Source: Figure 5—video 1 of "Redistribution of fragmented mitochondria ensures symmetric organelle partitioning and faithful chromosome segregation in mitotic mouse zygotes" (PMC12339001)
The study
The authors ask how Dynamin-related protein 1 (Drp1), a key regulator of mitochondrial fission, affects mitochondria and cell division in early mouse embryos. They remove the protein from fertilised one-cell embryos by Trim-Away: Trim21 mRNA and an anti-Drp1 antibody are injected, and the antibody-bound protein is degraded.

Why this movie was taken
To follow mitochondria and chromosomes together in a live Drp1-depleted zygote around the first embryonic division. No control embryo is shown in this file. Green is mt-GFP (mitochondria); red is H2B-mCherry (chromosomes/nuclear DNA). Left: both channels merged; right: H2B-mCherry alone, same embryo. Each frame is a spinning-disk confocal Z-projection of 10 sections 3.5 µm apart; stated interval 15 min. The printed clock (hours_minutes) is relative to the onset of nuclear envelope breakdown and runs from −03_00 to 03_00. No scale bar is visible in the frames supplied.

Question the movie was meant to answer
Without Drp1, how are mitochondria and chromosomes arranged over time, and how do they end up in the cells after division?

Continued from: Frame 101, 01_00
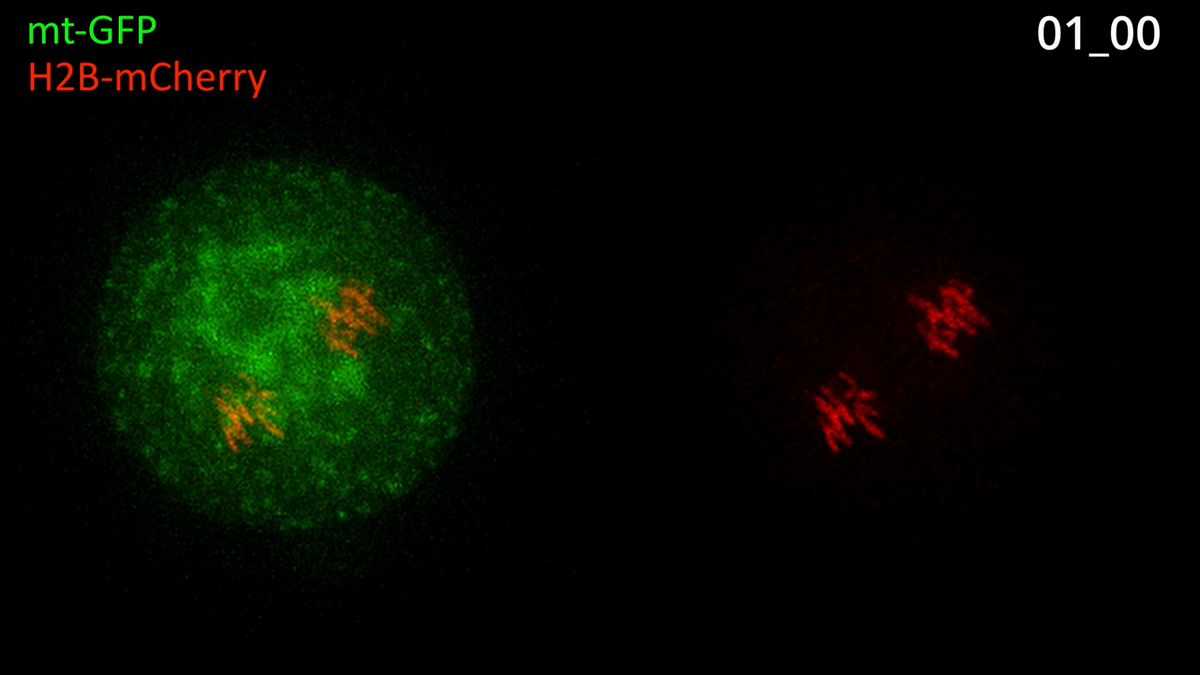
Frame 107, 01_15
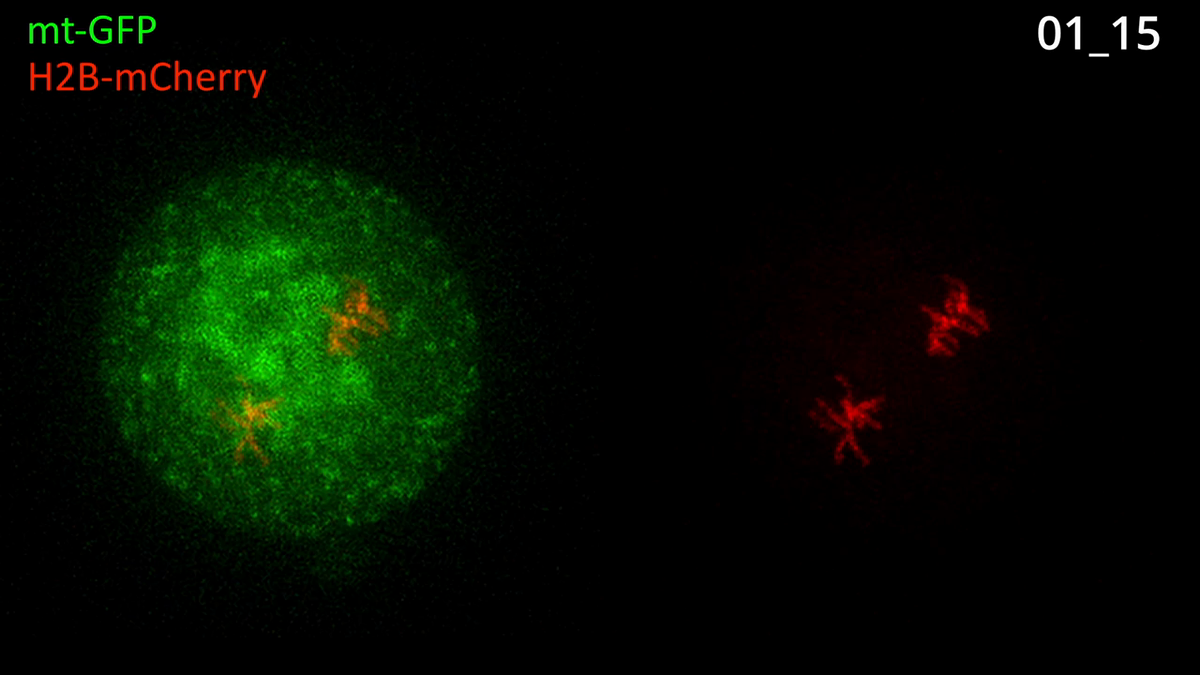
The zygote is still in prometaphase, and each genome is now being organised around its own centre. In the set farther from the discrete mitochondrial clump, the roughly parallel rods become a star within 15 minutes, with arms radiating from a common middle. Mouse chromosomes carry their centromeres at one end, so this is the pattern expected when kinetochores are gathered at a spindle and the arms are left pointing outward, viewed close to the spindle axis. The set beside the clump is more elongated, with arms projecting from a denser core, perhaps a similar array seen obliquely. This strengthens the case for two separate spindles, possibly tilted differently, but tubulin is unlabelled and rotation of a set could contribute.

The sets come no closer, and neither shows sister separation, so anaphase has not begun. Mitochondria still fill the space between them, and the clump stays put. The aggregate thus survives chromosome reorganisation, without proving that it blocks spindle joining.

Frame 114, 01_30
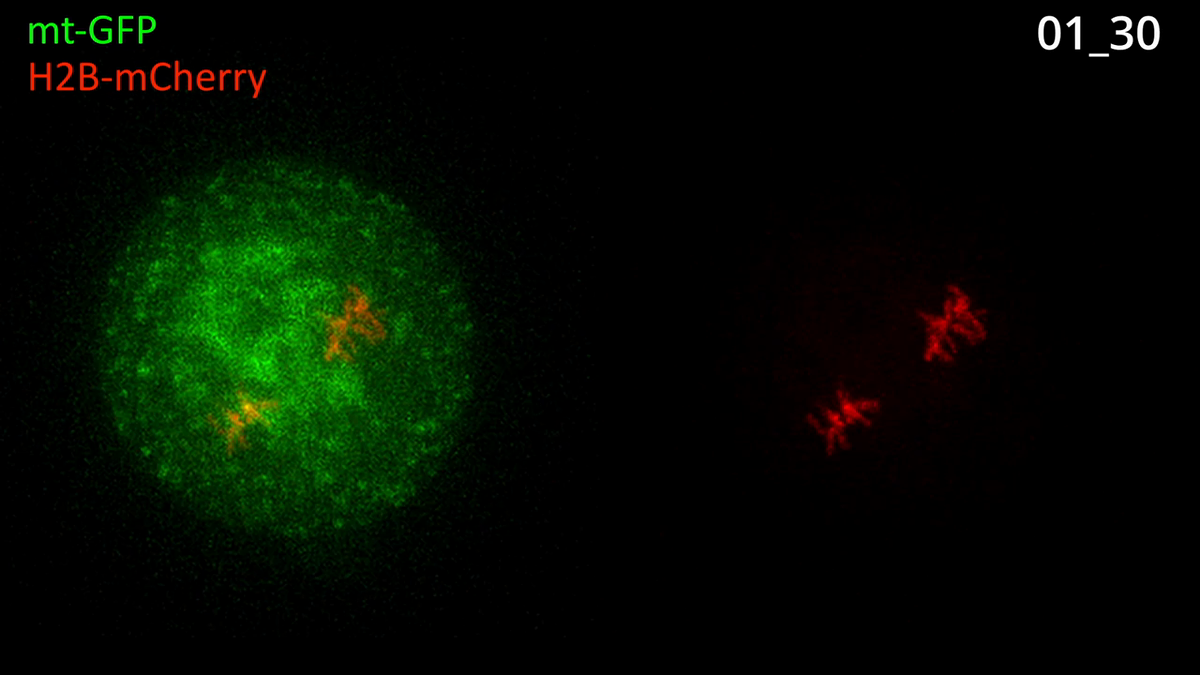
The zygote is still in prometaphase, and its two genomes now look more alike, each gathered toward its own plate-like arrangement. Within 15 minutes the star-shaped set shortens into a compact band with arms projecting from both flanks, as expected if kinetochores are aligning at the middle of a spindle now seen more from the side. This fits a tilting spindle, continuing congression, or both. The set beside the mitochondrial clump keeps its elongated form with projecting arms.

The two bands run in roughly similar directions, close to the line joining them. If each spindle lies across its band, the two would sit side by side and pull sisters apart in parallel without merging, but tubulin is unlabelled.

The sets stay as far apart as before, and no sister separation is visible. Mitochondria still occupy the gap, with the ring around its dim centre and the discrete clump both retained, so the aggregate outlasts this realignment too.

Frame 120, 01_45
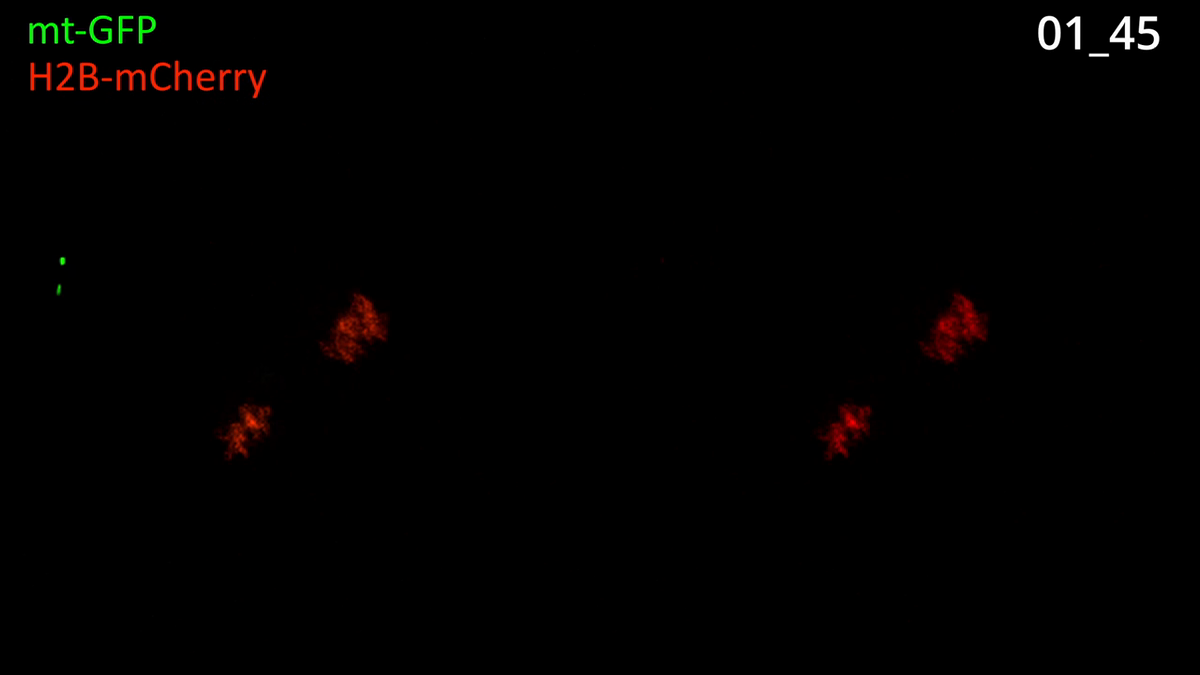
The zygote is probably at or near metaphase, with each genome compacting further in its own place. Within 15 minutes the arms that projected from both sets draw in. The set farther from the discrete mitochondrial clump becomes a short, knotted band, and the other becomes a broader, denser block in which single rods can no longer be followed. Both bands have become narrower across, continuing a trend since 01_00. This fits chromosomes congressing to two separate spindle equators, although tilting could also foreshorten the arms. Each set looks lumpy, almost double, but the lumps lie end to end along the band and not as two facing plates, so this is probably chromosomes clustering within the plate and not sister separation; I would not call anaphase.

The sets are no closer together, and their long axes still lie near the line joining them, so two side-by-side divisions remain plausible.

Mitochondria cannot be assessed: mt-GFP is absent from the whole cell at once, almost certainly a missing exposure, so whether the aggregate still fills the gap is unknown here.

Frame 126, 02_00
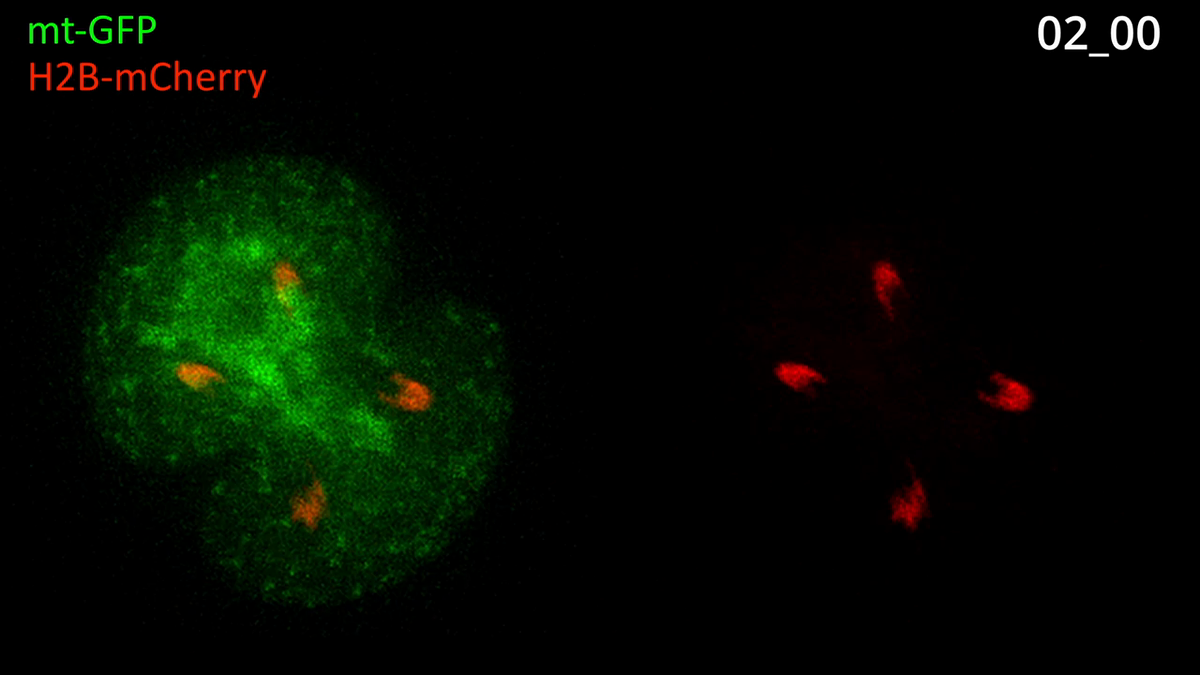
The zygote has gone through anaphase and is already cleaving, all within 15 minutes. Each parental set has split across the line that joined them, giving four compact H2B-mCherry masses, two in each forming daughter. The two pairs of sisters have moved almost equally far apart, a little under half the former zygote diameter, along axes within about 10 degrees of each other. This supports two side-by-side spindles pulling in parallel and in step. Most masses trail arms back toward the division plane, as expected when kinetochores lead. A thin strand behind one may be a lagging arm.

A furrow cuts in from both sides between the separated sisters, presumably placed by signals from both spindle midzones. Each daughter should thus receive a copy of each genome, but the copies remain apart, so binucleate daughters are likely.

The mitochondria, visible again, still form a ring around a dim centre. Most lies in the larger lobe, with a tongue crossing the division plane, so partitioning looks unequal, although cytokinesis is unfinished. The aggregate did not block anaphase; it may still have kept the spindles apart.

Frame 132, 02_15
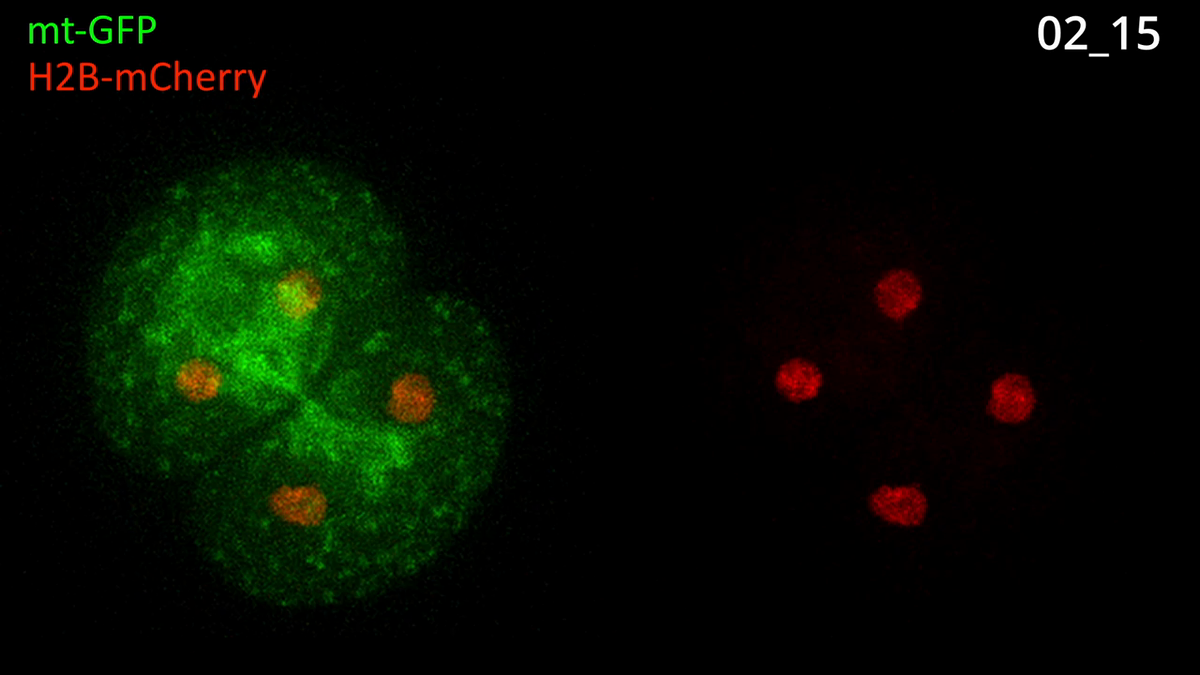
The zygote exits mitosis and becomes two binucleate daughters. Within 15 minutes all four H2B-mCherry masses lose their trailing arms and become rounded, smooth-edged and more even. This is what falling Cdk1 activity should produce, as chromosomes decondense and envelopes reform around them, although the envelope itself is unlabelled. The thin strand seen at 02_00 is gone and no chromatin spans the division plane, so it was probably a lagging arm. One nucleus is wider and indented, perhaps because its chromosomes have not fully merged. Each daughter holds two well-separated nuclei, presumably one copy of each parental genome, confirming the binucleate outcome expected earlier.

The furrow has nearly closed, pinching the mitochondrial aggregate into an hourglass that narrows to a point between the daughters. The actomyosin ring can therefore squeeze through the aggregate, but whether this severs mitochondria or pushes them aside is not resolved. The larger daughter clearly keeps more of the mt-GFP signal, so mitochondrial inheritance is unequal.

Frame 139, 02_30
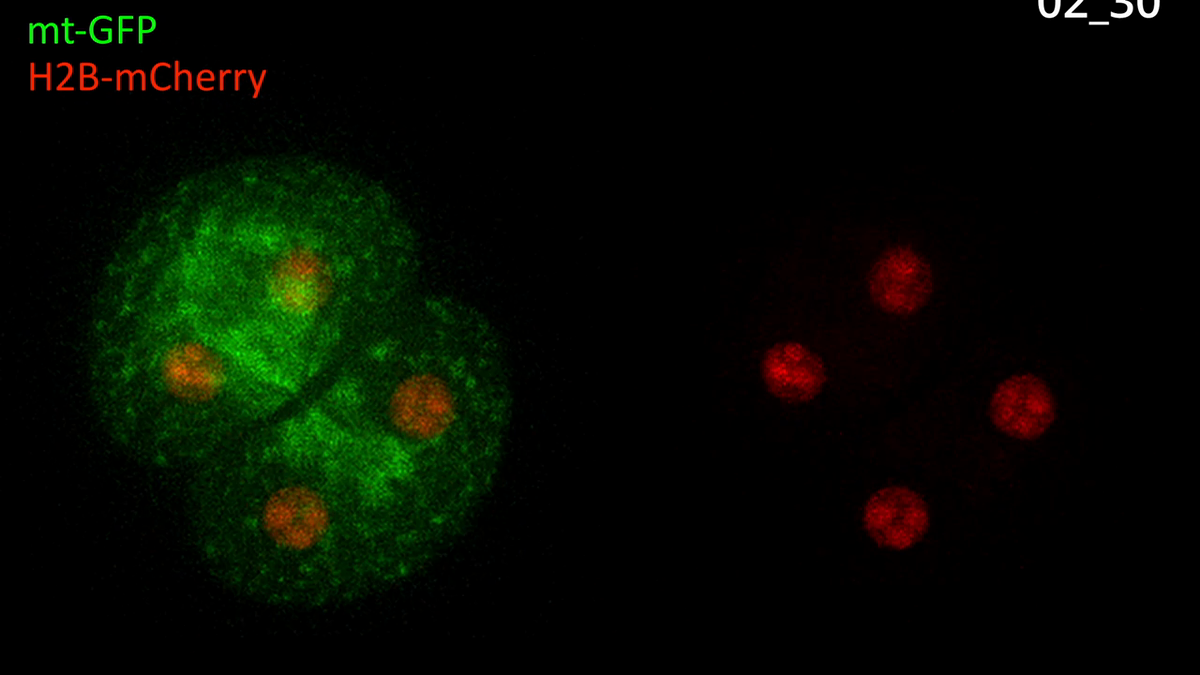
The two daughters enter interphase, and all four nuclei are importing protein and swelling. Each H2B-mCherry mass widens by roughly a quarter in 15 minutes, which for a sphere about doubles its volume, and becomes a round disc of dimmer, patchier chromatin. This fits sealed envelopes with working nuclear pores. The small dark gaps may be nucleolar precursor bodies re-forming. The indented nucleus has rounded up, so its chromosomes now appear to share one envelope, and no micronuclei are resolved.

Within each daughter the two nuclei remain well apart, so the binucleate state persists into the next cycle.

Cytokinesis advances: a narrow gap free of mt-GFP now cuts across the point where the mitochondrial hourglass was pinched. The aggregate has therefore been divided between the cells, though a thin remaining bridge cannot be excluded. Mitochondria remain massed near the division plane and among the nuclei, with more in the larger daughter. Their blurrier appearance could be slight dispersal or focus.

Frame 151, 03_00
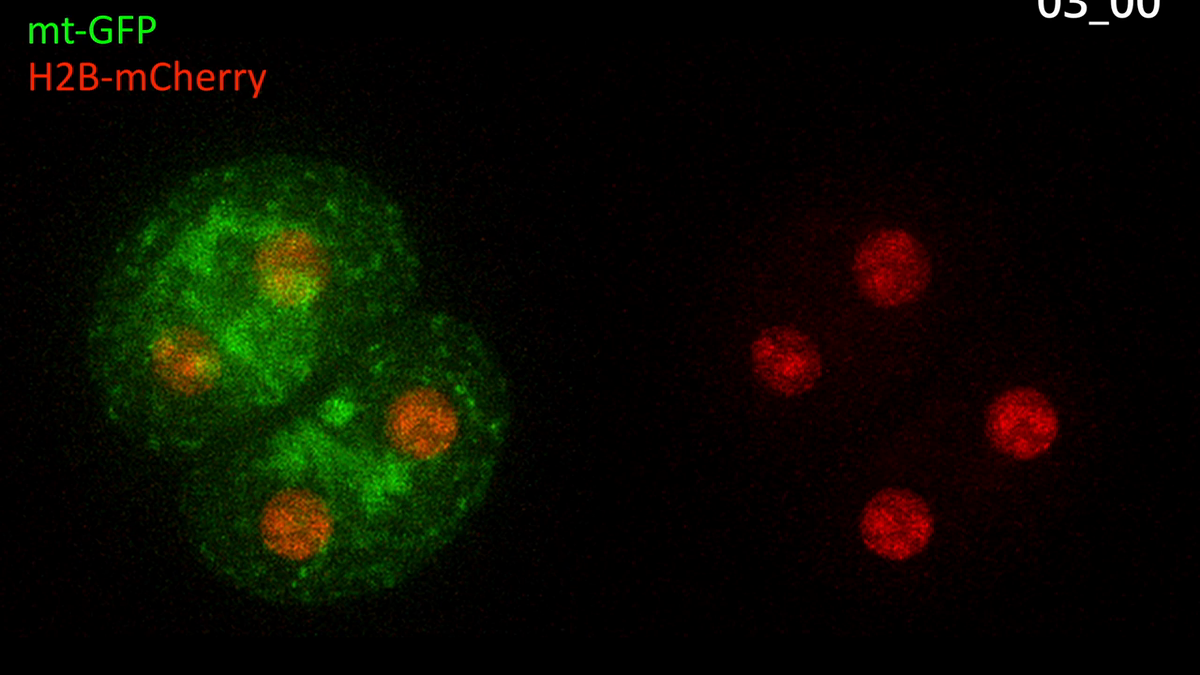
Both daughters settle into interphase, each keeping two separate nuclei. All four nuclei continue to swell, but more slowly: their diameters grow by roughly 10 to 25% in 30 minutes, as expected when the first burst of protein import after envelope sealing subsides. H2B-mCherry becomes more evenly spread in most nuclei, consistent with further decondensation, though noisier signal may blur texture. The centres of the paired nuclei do not approach each other, so the parental genomes, presumably still separate, have not been reunited.

Mitochondria stay aggregated after division. In the smaller daughter they form a mass between the nuclei and a compact clump near the division plane, distinct by 02_45; in the larger, a broader patchy mass lies between and beside the nuclei. This argues against the slight dispersal I suggested at 02_30. No mitochondrial bridge is visible, so partitioning looks complete. It is moderately unequal: the larger daughter shows nearly 60% of the mt-GFP signal with only about 52% of the area, a rough figure because the projection may miss part of each cell. The sequence fits aggregates hindering genome union without stopping division, but causation needs controls.

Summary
A mouse zygote must bring two parental genomes together so that their spindles align and divide as one, and share its egg-derived mitochondria between two daughters. In this Drp1-depleted zygote, mitochondria were clumped between and beside the pronuclei from −03_00 and stayed so, although they shifted locally. The pronuclei came no closer, their centres staying just over a third of a zygote diameter apart. Larger-pronucleus chromatin condensed by 00_00 and the smaller followed by 00_15. The two chromosome sets then stayed apart through prometaphase, each organised around its own centre and narrowing into its own band by 01_45, so two separate spindles are likely although tubulin is unlabelled. Sisters separated between 01_45 and 02_00, along nearly parallel axes, and one furrow cut between them. By 02_15 each daughter held two nuclei, presumably one copy of each parental genome; these swelled but remained separate to 03_00. The furrow pinched the mitochondrial aggregate into an hourglass, and a gap separated its halves by 02_30. Both daughters inherited aggregated mitochondria, in moderately unequal amounts.

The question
The movie answers partly. It shows the arrangement clearly for this embryo: mitochondria aggregate between and beside two genomes that never unite (−01_00, 00_15, 01_00), and both daughters end up binucleate with clumped mitochondria (02_15 to 03_00). The larger daughter holds about 60% of the mt-GFP signal with 52% of the area, but a projection of ten sections may miss part of the cell. No mt-GFP was recorded at 01_45, just before anaphase. A control zygote from the same study has fine-grained mitochondria, pronuclei that already abut at −03_00 and one chromosome plate by 01_00, so all three features look abnormal here. Even so, another Drp1-depleted zygote joined its sets by 01_00, and single embryos cannot show that Drp1 loss caused this separation. Nor can the movie show that the aggregate kept the genomes apart, since the pronuclei were already separated at −03_00.

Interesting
1. Two separated chromosome sets entered anaphase within the same interval, yet a single furrow formed (01_45 to 02_00). Other Drp1-depleted zygotes in the study with separated sets cleaved transiently into three or four lobes. The near-parallel sister axes here may let both midzones specify one plane, as misaligned spindles can cause cleavage into three or four cells (PMC8563290). I am confident of the timing to within 15 minutes and of the axes in projection, less so of the spindles. Faster imaging with tubulin, cyclin B1 and RhoA reporters would test this.

2. Mitochondria partly enclosed a dim pocket beside the pronuclei from −03_00; the ring sharpened by 00_15 and lasted through anaphase. Something may exclude them from it, but its contents are a guess. Clustered endoplasmic reticulum is less likely than it seems, because in another Drp1-depleted zygote the ER marker was concentrated with the mitochondrial aggregates. An ER marker in this configuration, or correlative electron microscopy, would show what is there.

3. The larger pronucleus condensed first, by one interval or so. A control zygote also has one genome ahead of the other at 00_00, so this may be normal variation and not an effect of distance. The order is clear, its cause is not. Cdk1-activity and lamin reporters, with varied pronuclear spacing, would distinguish these.

